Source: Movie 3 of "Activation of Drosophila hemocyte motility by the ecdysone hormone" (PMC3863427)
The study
The authors bleed hemocytes (macrophage-like blood cells) from Drosophila larvae and pre-pupae, culture them on collagen IV, and compare their shape, movement and cytoskeleton between stages, with or without added hormone 20-hydroxyecdysone or a dominant-negative ecdysone receptor.

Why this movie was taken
It records wild-type (Oregon-R) hemocytes isolated at the white pre-pupal stage, the onset of metamorphosis, when the animal has had its own ecdysone pulse. They serve as a reference for larval cells. Single panel, transmitted light (the caption says bright field), greyscale, no fluorescent marker. One frame every 15 s; printed clock 00:00 to 20:00, taken as min:s (20 min). Scale bar 10 µm. The very bright white object is not identified in the paper.

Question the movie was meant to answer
What do the outlines, cell edges and positions of these isolated hemocytes do over 20 minutes?

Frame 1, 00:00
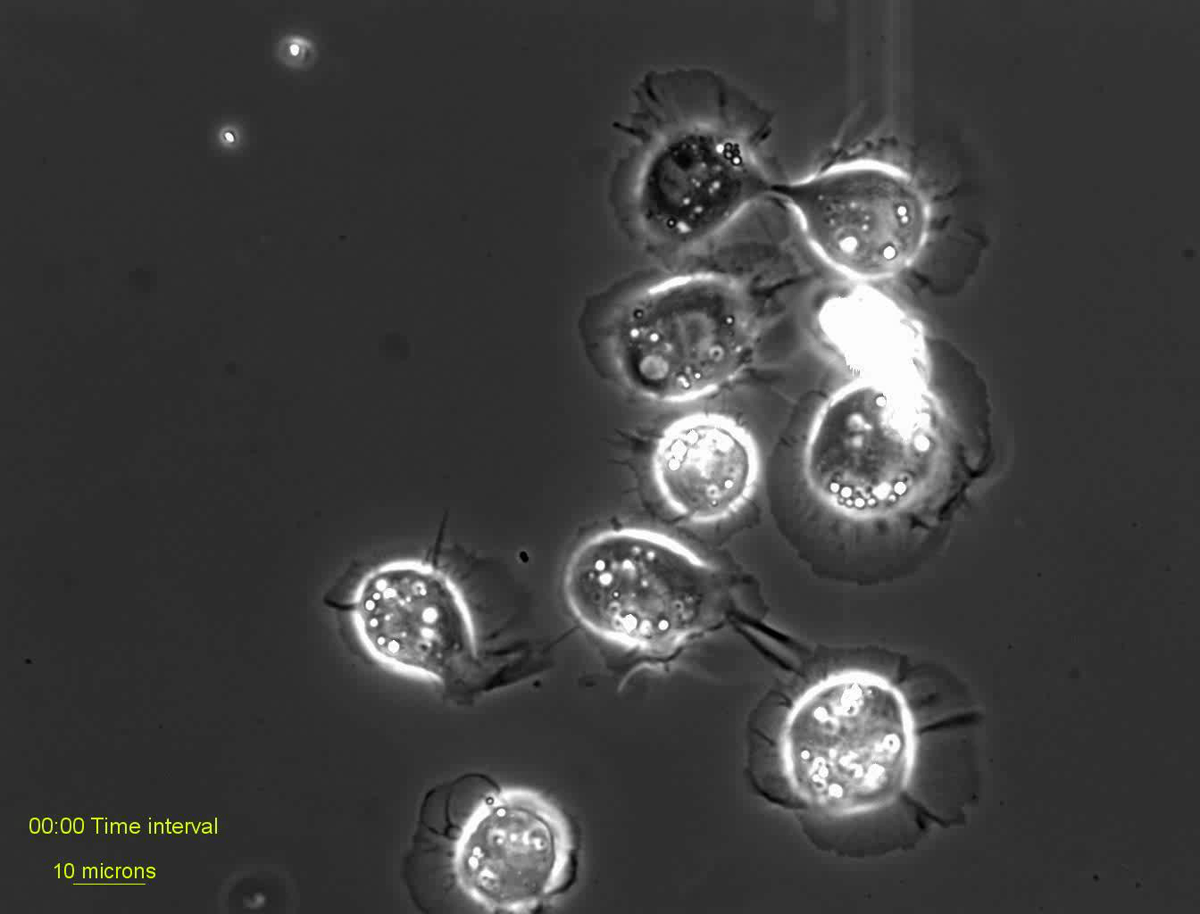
These hemocytes are probably mostly plasmatocytes, the fly's macrophages, which engulf microbes and dying cells. In other work, many larval hemocytes sit attached beneath the cuticle, then disperse around the onset of metamorphosis, when the steroid ecdysone acts through its nuclear receptor to change gene expression. These cells have already met that pulse in the animal, so the movie asks whether, alone on collagen IV, they push out edges, polarise and travel. Such movement normally needs Arp2/3-driven actin growth at the front, integrin grip on the matrix and myosin contraction at the rear.

Here the cells are attached and spread to different degrees. Most have a thick, haloed body filled with refractile granules and vacuoles, perhaps lipid or phagocytic cargo, surrounded by a thin, darker lamella. The largest lamella, beside the unidentified bright object, makes its cell roughly 30 µm across. Dark radial spikes cross several lamellae, probably actin bundles or folds in the sheet. One compact, round cell has only a narrow, spiky fringe. Others are drawn out: two lower cells taper into processes, and a thin bridge joins the uppermost pair, either a contact under tension or a remnant of division. These asymmetric shapes suggest polarity, but a single frame cannot show movement.

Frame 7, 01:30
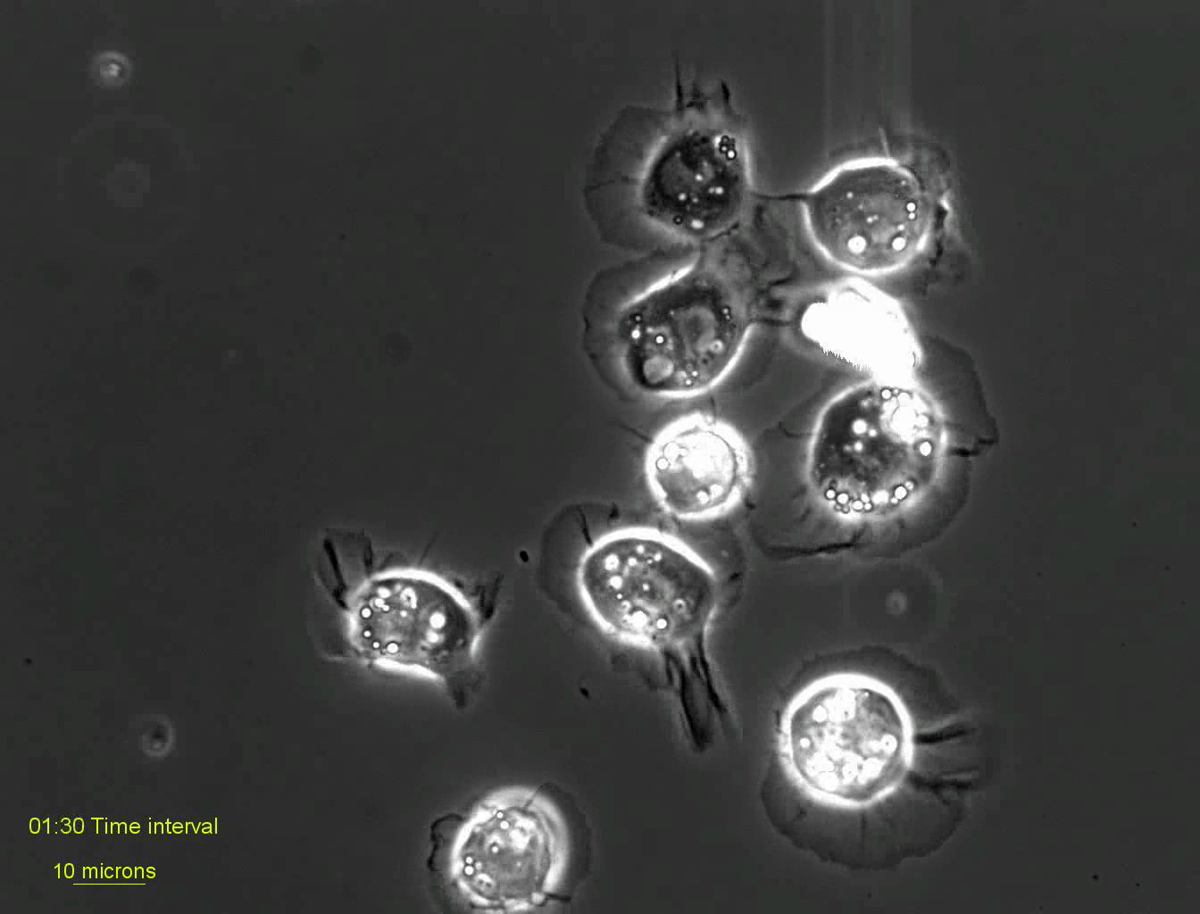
The hemocytes are rebuilding their edges within seconds while their bodies stay almost in place, so this is protrusion and retraction without net travel yet. The central oval cell shows both. A fan of blurred, then sharper, parallel strands settles beneath its body by 00:30, probably sheet coming down onto the collagen. The older strand that reached the large round cell lets go around 01:00 and closes toward this fan, while a lamella several micrometres wide spreads from the opposite flank. The leftmost cell draws in its long process to a small knob and fans out a spiked sheet on the far side. The lowest cell likewise loses its looped left lamella and opens a new one on its right by 01:30. Probably Arp2/3-driven actin growth pushes the new sheets while myosin contraction and integrin release free the old attachments.

Retraction also folds the sheet: the largest lamella pulls in its lower margin, where a dark ridge forms, and the upper-right cell's outer lamella crumples inward. This favours folds for some of the dark spikes noted earlier. The bridge between the top pair thins as both bodies round up, fitting a stretched contact, though a division remnant remains possible. The tapered shapes were therefore transient, not settled polarity.

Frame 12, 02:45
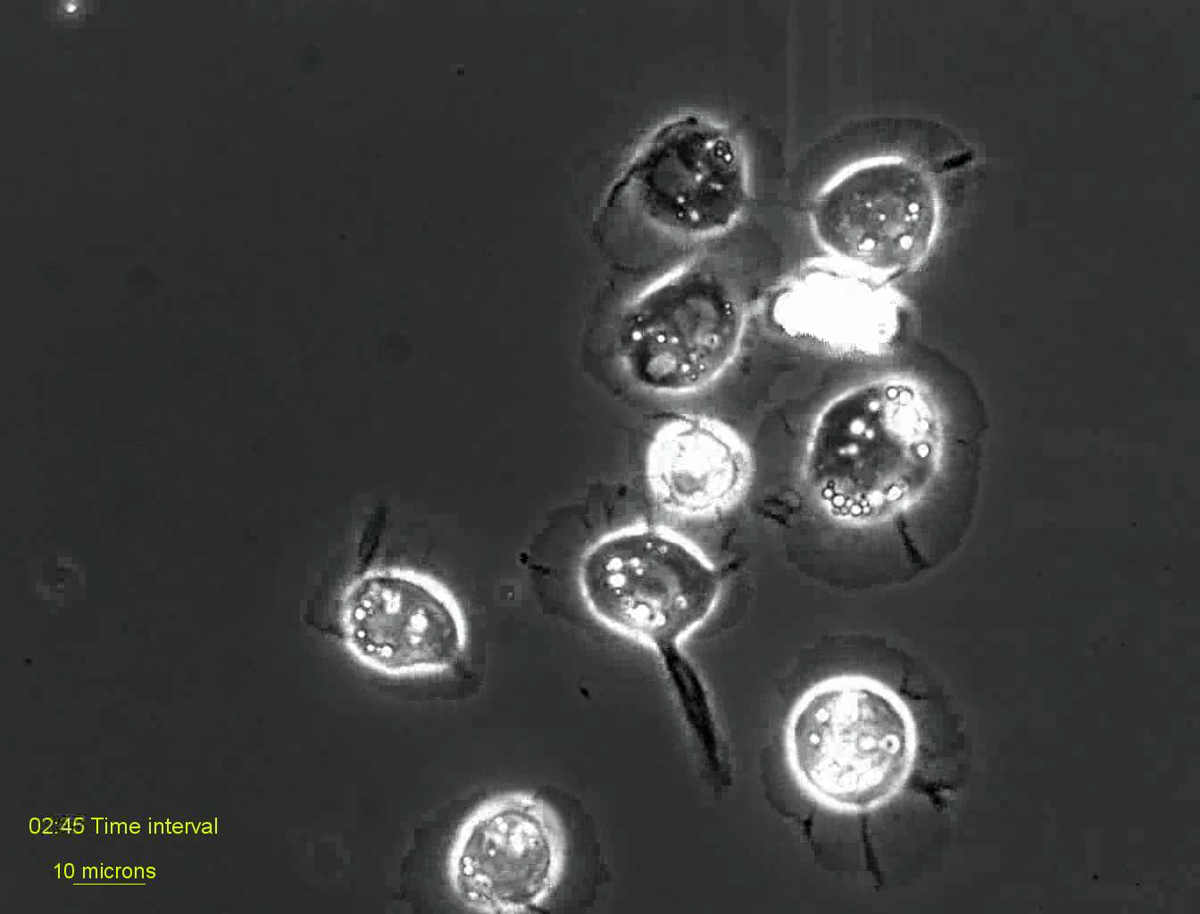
The hemocytes keep exchanging one part of their margin for another: old sheets gather into narrow folds while smooth lamella grows elsewhere. The upper-right cell replaces its crumpled edge with a broad lamella by about 02:15, leaving one short dark rod. The largest lamella spreads a few micrometres past its former lower border, while the ridge there shrinks to a small knot. Collapse of a ridge within about a minute again favours folded membrane over stable actin bundles, though folds may also contain actin.

The central oval cell merges its strands into one process, whose tip advances roughly 6 µm, fastest at first, as the body tapers toward it. The body does not move away, so this is probably active extension rather than a trailing retraction fibre; the taper suggests tension. The leftmost cell gathers its spiked sheet into a process and later opens a small lamella opposite.

The bridge between the top pair fades to a faint line as the right-hand body loses its point, consistent with tension easing. Bodies shift only about a micrometre, so remodelling is still not migration.

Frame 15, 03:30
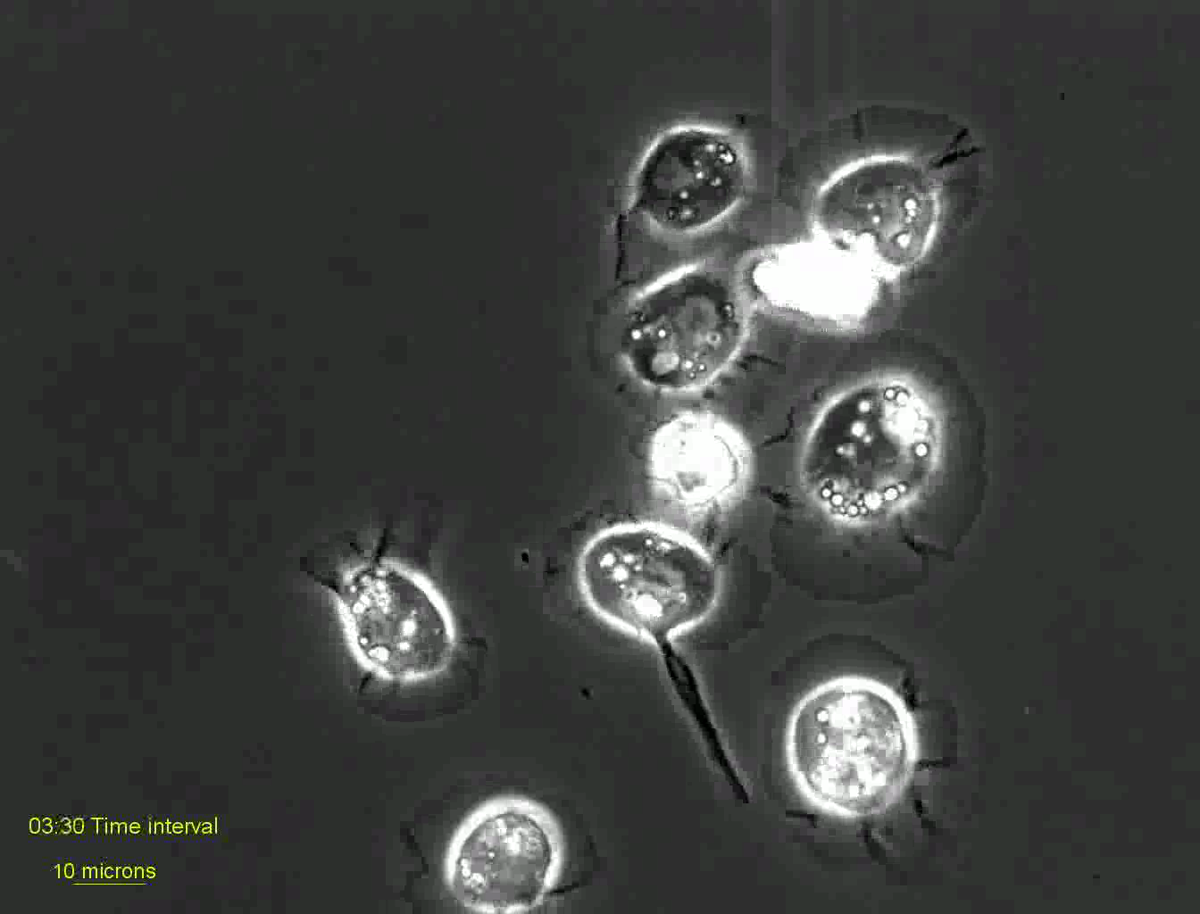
The hemocytes still remodel their margins in place, but in some cells collapse and growth now fall on opposite sides, as they would in a cell starting to polarise. The leftmost cell shows this best: its upper sheet gathers into spiked folds, its body tapers toward them, and its lamella spreads about 3–4 µm on the far side. Probably contractile tension loads the folded side while actin assembly favours the other, yet the body barely shifts, so the adhesions still hold.

The central oval cell lengthens its process steadily, its tip gaining roughly 4 µm as the shaft narrows to a needle. An outward-moving tip again argues against a simple retraction fibre, while the thinning suggests that sheet or folds are being drawn into the process. This cell also loses lamella on its left flank and widens it on the right.

The upper-left cell draws its lower lamella into one thin strand and rounds up, showing again that a dark spike can form from a collapsing sheet. The unidentified bright object slides several micrometres against the upper-right cell, so it seems only loosely attached.

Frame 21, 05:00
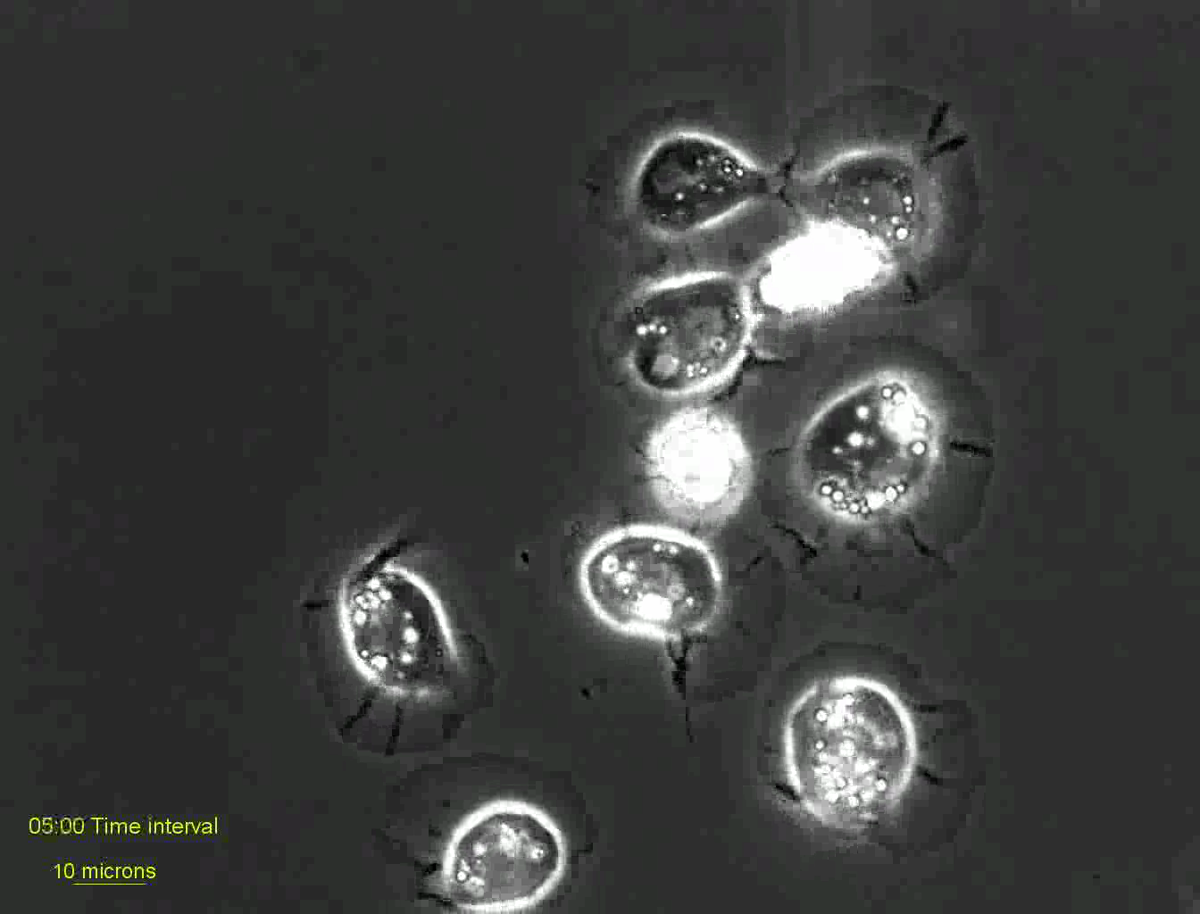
The hemocytes now undo the asymmetries they had built, so polarity here lasts only minutes and does not yet become travel. The central oval cell reverses its long process: the tip withdraws roughly 12 µm, the shaft kinks and collapses to a short, branched stub with a hair-thin extension, and the body loses its point while lamella spreads beside the stub. The body is not pulled toward the tip, so the process probably lacked firm adhesion and was drawn back by contraction. The leftmost cell merges its folds into one rod that swings against the body, and lamella now wraps its lower and left flanks.

The lower-right round cell collapses its lower lamella between 03:45 and 04:15, rolling it into a thick, bright-edged fold against the body while its right lamella widens. This is sudden retraction on one flank with growth on the next.

The uppermost pair reconnects. The upper-left cell loses its lower strand, spreads lamella on its outer side and, from about 04:15, tapers toward its neighbour, which then tapers back; by 05:00 a dark, branched junction joins them. A bridge that disappears and returns favours renewed contact under tension over a division remnant, although a strand too thin to see could have persisted.

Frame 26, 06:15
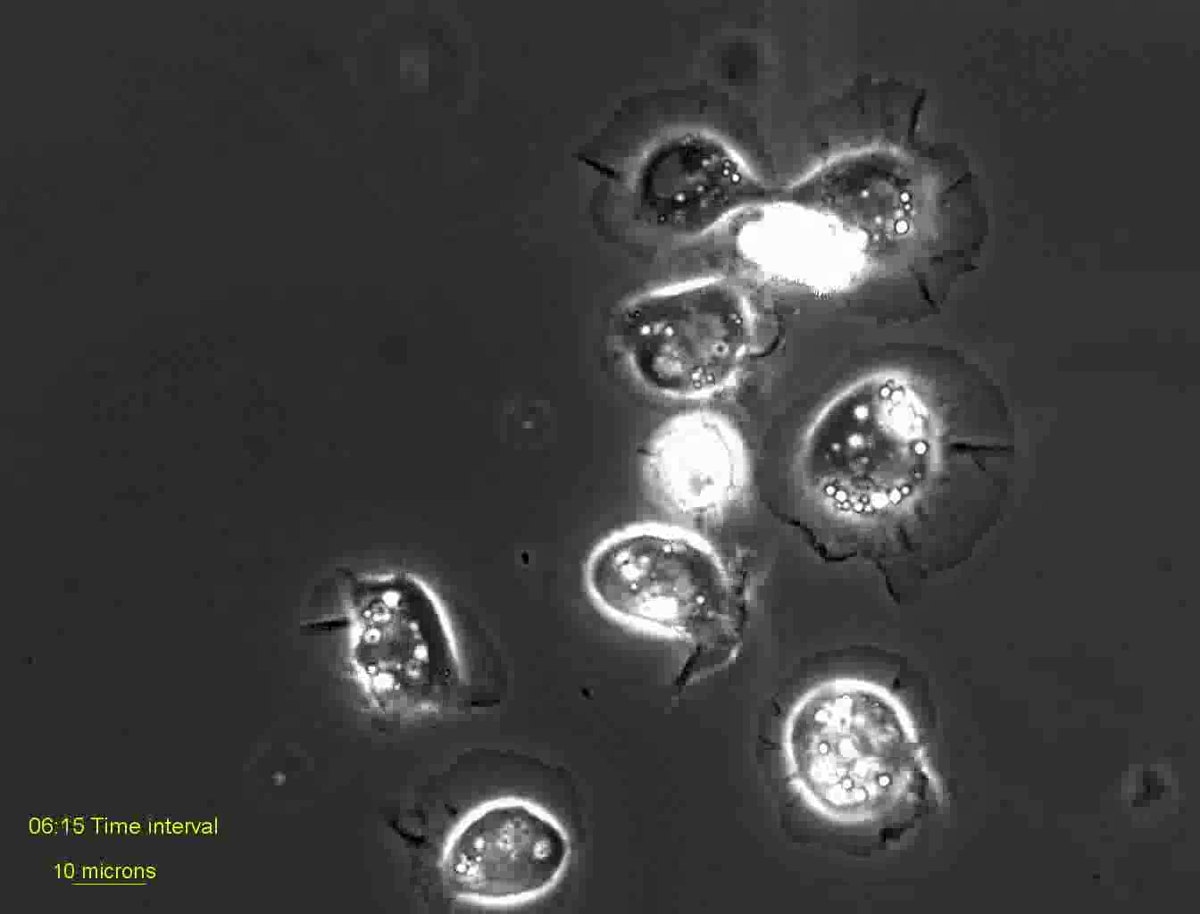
Several hemocytes now collapse lamella on one flank within seconds, so retraction outpaces growth here, although the bodies still barely travel. The lower-right round cell loses about 6 µm of its right-hand sheet, mostly between 05:45 and 06:00, leaving a crumpled rim. The central oval cell likewise gathers its right lamella against its body, which tapers toward the folds, and the leftmost cell draws in its lower sheet. Adhesions probably let go abruptly under myosin tension. The near-coincidence may be chance or a shared disturbance of the culture; the sharper contrast from 06:00 makes edges clearer but does not explain the lost area.

The largest lamella splits its behaviour, rolling its lower-left margin into a thick ridge by 05:45 while its right edge advances about 3 µm and the rod there lengthens.

The uppermost pair turns its branched junction into a smooth, wider neck as both bodies stretch into it. That suggests firmer contact, but overlap, fusion or a persistent division bridge cannot be separated here, partly because the bright object has slid alongside it.

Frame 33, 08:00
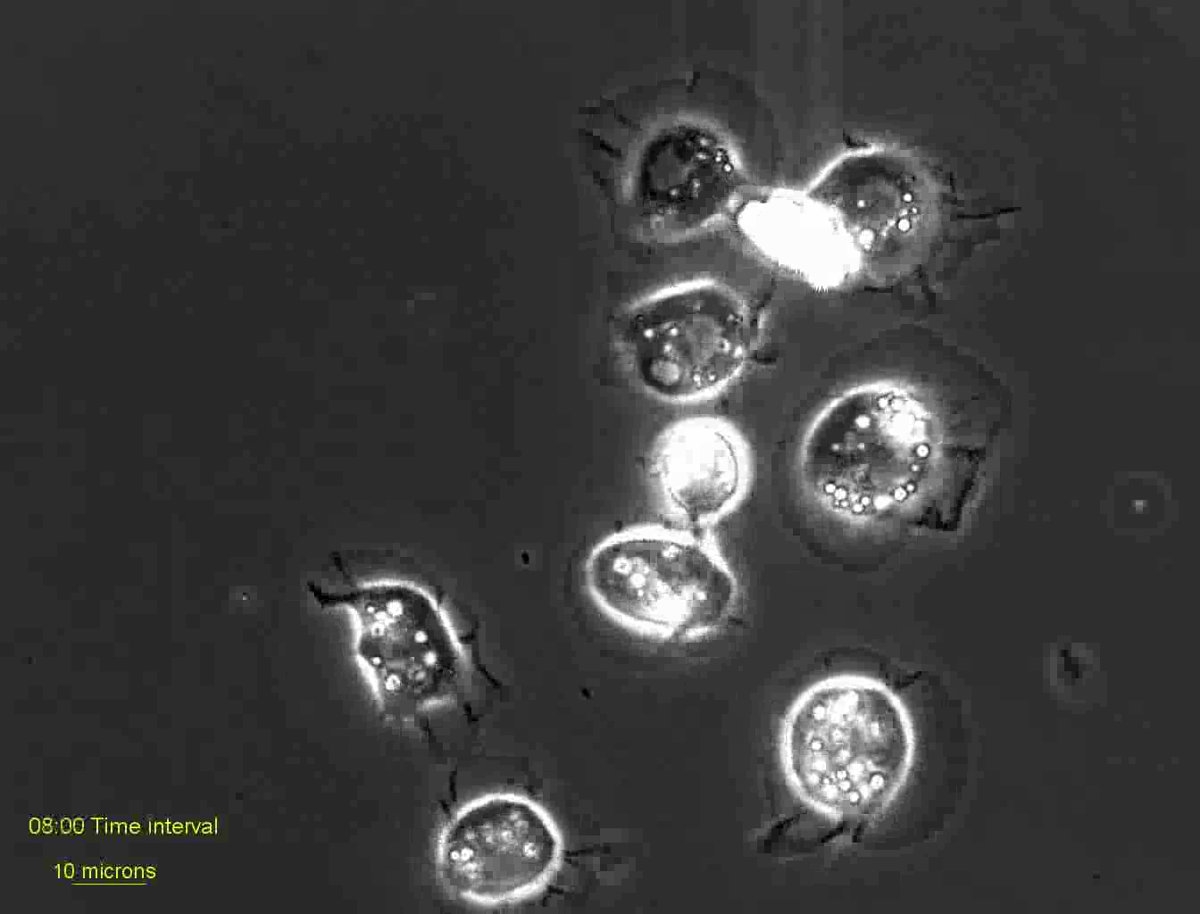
The hemocytes now reassign which flank carries lamella within about a minute, still without moving their bodies, so collapse at one site does not commit a cell to retreat from it. The lower-right round cell shows this best: it regrows roughly 8 µm of sheet on the flank that collapsed earlier, while its opposite lower margin gathers into dark folds. Probably freed actin and membrane feed new Arp2/3-driven growth as contraction shifts elsewhere.

The largest lamella flattens its lower-left ridge and spreads smoothly there by about 07:00, then its lower-right corner folds inward several micrometres by 07:30, leaving an angular ridge. The upper-right cell loses much of its outer sheet to radial spikes, again favouring folds.

The central oval cell drops its right-hand folds and tapers toward the compact cell above, which it joins by about 07:30, probably through an adhesive contact under tension. In the uppermost pair, the smooth neck narrows and the left body rounds up as the bright object rotates into the gap. This weakens the case for fusion, although the object hides any remaining link.

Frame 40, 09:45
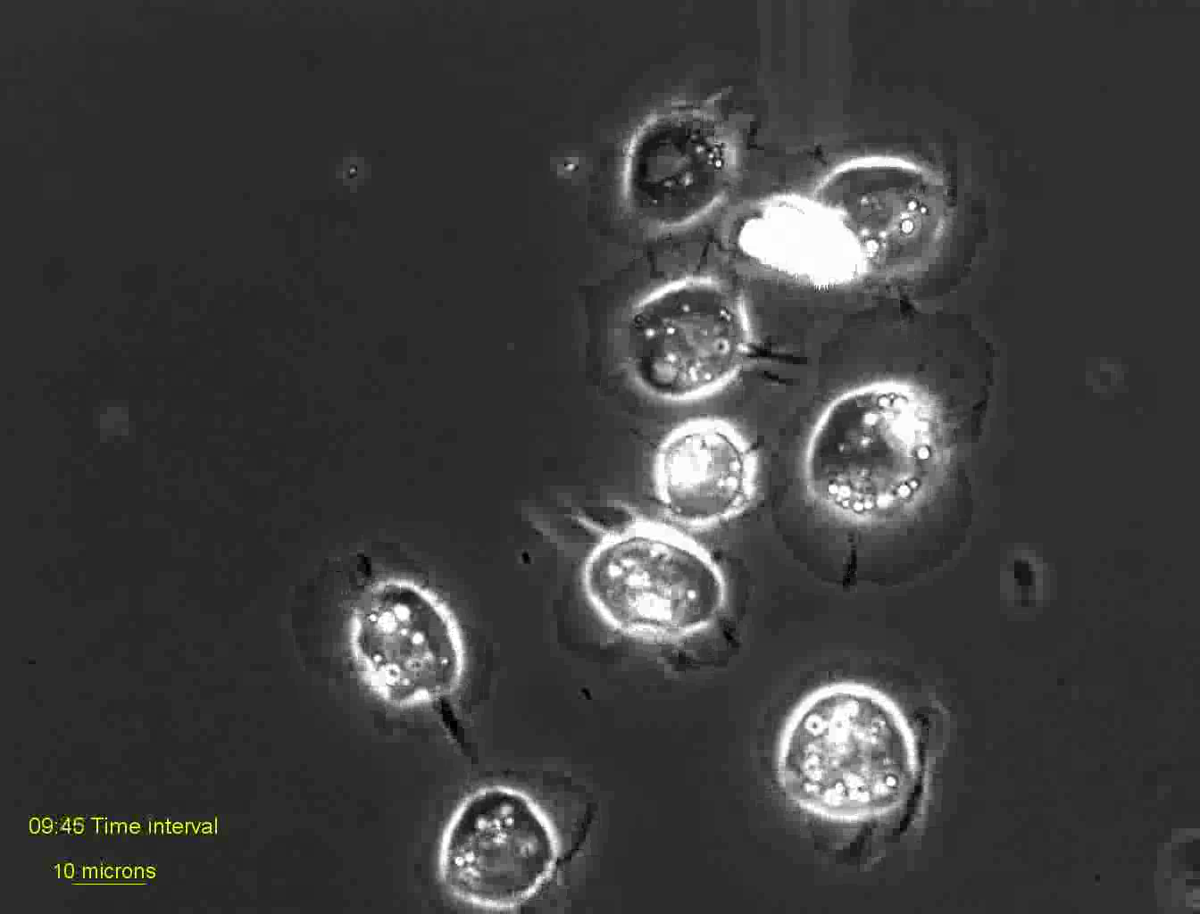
The hemocytes let go of neighbours and redeploy lamella, but their bodies still shift only about a micrometre, so contacts, like fronts, remain temporary. The central oval cell loses its taper toward the compact cell by about 08:30 and rounds off, as expected if an adhesive contact under tension failed, though the bodies stay close enough that a fine link could persist. The leftmost cell's lower process, which meets a spike from the lowest cell until about 08:45, is separate by 09:00. From 09:15 the central oval cell carries blurred, bright-edged processes reaching 10 µm or more to its upper left. Their defocus suggests they are lifted off the collagen, perhaps as ruffles or freed sheet. The upper-left cell also loses its taper and rounds up, further weakening fusion or a lasting division bridge.

The leftmost cell reverses its asymmetry: its upper process shrinks as roughly 8 µm of lamella spreads there, and opposite strands merge into one tail. This is front-and-rear geometry without travel, probably because adhesions hold.

The largest lamella clears its ridge and refills as two lobes, whereas the lower-right cell's regrown sheet crumples again after 08:30. Repeated collapse there suggests weak local adhesion, and makes a purely culture-wide disturbance less likely.

